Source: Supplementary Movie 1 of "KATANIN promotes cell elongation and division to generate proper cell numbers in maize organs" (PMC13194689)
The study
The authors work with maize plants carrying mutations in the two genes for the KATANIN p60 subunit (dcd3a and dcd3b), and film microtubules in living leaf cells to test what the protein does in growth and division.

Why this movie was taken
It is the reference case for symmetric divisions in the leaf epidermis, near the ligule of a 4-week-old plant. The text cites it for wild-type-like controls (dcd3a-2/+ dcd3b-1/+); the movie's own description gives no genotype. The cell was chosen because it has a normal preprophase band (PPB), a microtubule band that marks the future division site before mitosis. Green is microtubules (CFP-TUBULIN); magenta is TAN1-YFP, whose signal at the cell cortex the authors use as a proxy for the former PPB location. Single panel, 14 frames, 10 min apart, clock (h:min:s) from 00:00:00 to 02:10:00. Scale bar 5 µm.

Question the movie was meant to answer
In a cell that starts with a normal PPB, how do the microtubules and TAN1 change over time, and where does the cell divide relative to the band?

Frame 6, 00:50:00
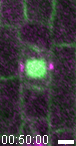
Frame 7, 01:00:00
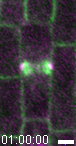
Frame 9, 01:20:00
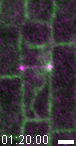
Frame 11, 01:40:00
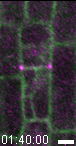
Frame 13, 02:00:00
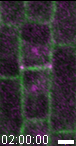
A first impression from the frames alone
Phragmoplast seems to start slightly toward the lower daughter, then meet TAN1 at its edges, leaving a gently bowed boundary. Seen: at 00:50 the centre of the tubulin block lies about 0.5-0.8 µm toward the lower daughter from the line joining the TAN1 patches. At 01:00 the two clusters still sit slightly low, and by 01:10 they are centred on TAN1. The boundary tubulin line at 01:40-02:10 then sags about 0.3-0.5 µm in the same direction at mid-cell, while its ends meet the TAN1 spots. The prophase nucleus at 00:00 was also centred slightly below the band. Inference: the plate centre may keep the original spindle position while the expanding edges are drawn to the marked site. This refines the earlier notes, which called the block level with TAN1 and the path nearly uncorrected. A simple CFP/YFP channel offset is less likely, because the two signals match at 01:10 and TAN1 is not shifted upward within the band at 00:10. The displacement is only a few pixels and is an eye estimate.

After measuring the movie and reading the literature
Phragmoplast offset too small to interpret
In one dividing maize leaf cell the young wall-building structure lies about a pixel or slightly more (0.1-0.5 µm, depending on the reference) to one side of the marked division line, but whether its edges are then pulled into line, leaving a bowed wall, cannot be decided from this movie.

First, what could not be tested: channel registration with beads, the raw stacks, and the position of the plate itself. The question is whether the phragmoplast in this one cell starts off the marked site and is drawn in at its edges.

Part of the observation stands. At 00:50 the tubulin block lies 0.46-0.47 µm below the TAN1 line at every threshold. But a pixel is 0.31 µm, and the TAN1 midpoint scatters by 0.7 px between frames. Comparing tubulin with tubulin, the block is below the preprophase band by 0.30 µm when all outlines set the drift, and on the same side with five of five smaller references, though by only 0.1-0.44 µm. The prophase nuclear ring is low in two of two frames, by 0.4-0.6 µm within one channel.

The rest is unresolved. The middle of the late boundary is below TAN1 in four of four frames, but measured in tubulin alone its displacement runs from +1.85 to -1.15 px depending on which outlines define drift, because the tissue stretches unevenly. The bow averages 0.15 µm and is absent in one of four frames; static side walls scatter similarly in single frames. The line is also below TAN1 at its ends, and the magenta plate at 01:20 is straight and level. The apparent re-centring between 01:00 and 01:10 mostly reflects a high TAN1 reading at 01:00; the clusters' mean height is the same in both frames.

Some measurements favour the reader. The clusters are less displaced than the block with five of five references, and the spindle is slightly low with four of five. The differences are a fraction of a pixel in most references, so they neither establish nor exclude inheritance from the spindle. Edge attraction as a mechanism is untested.

Fig. 5d seems to show the same cell turned by 180° (inferred). By eye its telophase clusters are level with TAN1, whereas its overlay puts the mid-plate about a pixel off in the movie's direction. One of three other movies was testable: in Movie 2 the spindle and the young phragmoplast lie on opposite sides of the line, which argues against a carried-over position.

The paper reports correct placement in 69/69 wild-type cells and plots nuclear offset and phragmoplast angle and length, but I found no plate offset or curvature. The nearest paper opened shows phragmoplasts returning to TAN1-marked sites in a maize mutant. I conclude ordinary small scatter, most likely; interest is low.

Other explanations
1. Plate centre keeps an earlier position while edges are drawn to TAN1 (reader): 10%. For: ring and block low, spindle slightly low with 4 of 5 references, clusters less displaced than block with 5 of 5, averaged bow about 0.5 px. Against: no step from 01:00 to 01:10; magenta plate at 01:20 straight and level; late line is below TAN1 at its ends too; in Movie 2 spindle and phragmoplast lie on opposite sides. The spindle being nearly level with the PPB is only weak evidence against, since spindle and block differ by about a third of a pixel with side-wall references.

2. Fixed CFP/YFP offset as whole cause: 8%. For: late line low even at its ends; magenta block centre in frame 6 is 0.3-0.9 px above green. Against: wall registration -0.66 to +0.49 px, averaging near zero (bleed or video colour mixing could bias this); at 00:10 TAN1 lies below the tubulin PPB.

3. Late tubulin is daughter cortical microtubules, denser on one face: 8%. Fits appearance at 01:40 after phragmoplast loss; no plate marker, so untested.

4. Growth, tilt or focus change: 9%. For: bottom reference moves about 3 px and reverses the plate sign; single plane shown. Against: side-wall references still give +1.1 to +1.5 px.

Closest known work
Nearest opened: PMC11234383 (keyword passages). Maize dcd1, same CFP-TUBULIN/TAN1-YFP markers; phragmoplasts that 'return to the division site' versus misoriented ones; TAN1 near the phragmoplast midline. Same: phragmoplast reaching a TAN1-marked site. Differs: large deviations in a mutant. Left as new here: only a possible 0.1-0.5 µm offset in one normal cell, without a demonstrated correction.

PMC3395808 (keyword passages): review; pok1 pok2 phragmoplasts lack guidance to the cortical site.

PMC9072379 (keyword passages): spindle motility shifts the division site in a moss mutant; much larger shift.

PMC4171706 (a check found no matching passage; abstract only): myosin VIII guides phragmoplast expansion.

PMC10118269: not in the open collection; may hold a direct answer, untested.

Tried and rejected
Half-pixel grid registration clustered at ±0.5 px from interpolation smoothing and was dropped for integer correlation with a parabola, which followed imposed 1 px steps with a constant bias near -0.36 px. Tubulin-line fits at 01:20-01:30 unusable. Threshold-0.5 spindle centroid at 00:20 caught only the lower cap. Sag on end walls too noisy. Frame 6 green is saturated, so several thresholds were used. Bottom-outline drift reference is itself unstable. My earlier claims that tubulin alone shows a robust +0.30 µm plate offset, and that a level spindle rules out the reader's view, were weakened by a check and withdrawn.

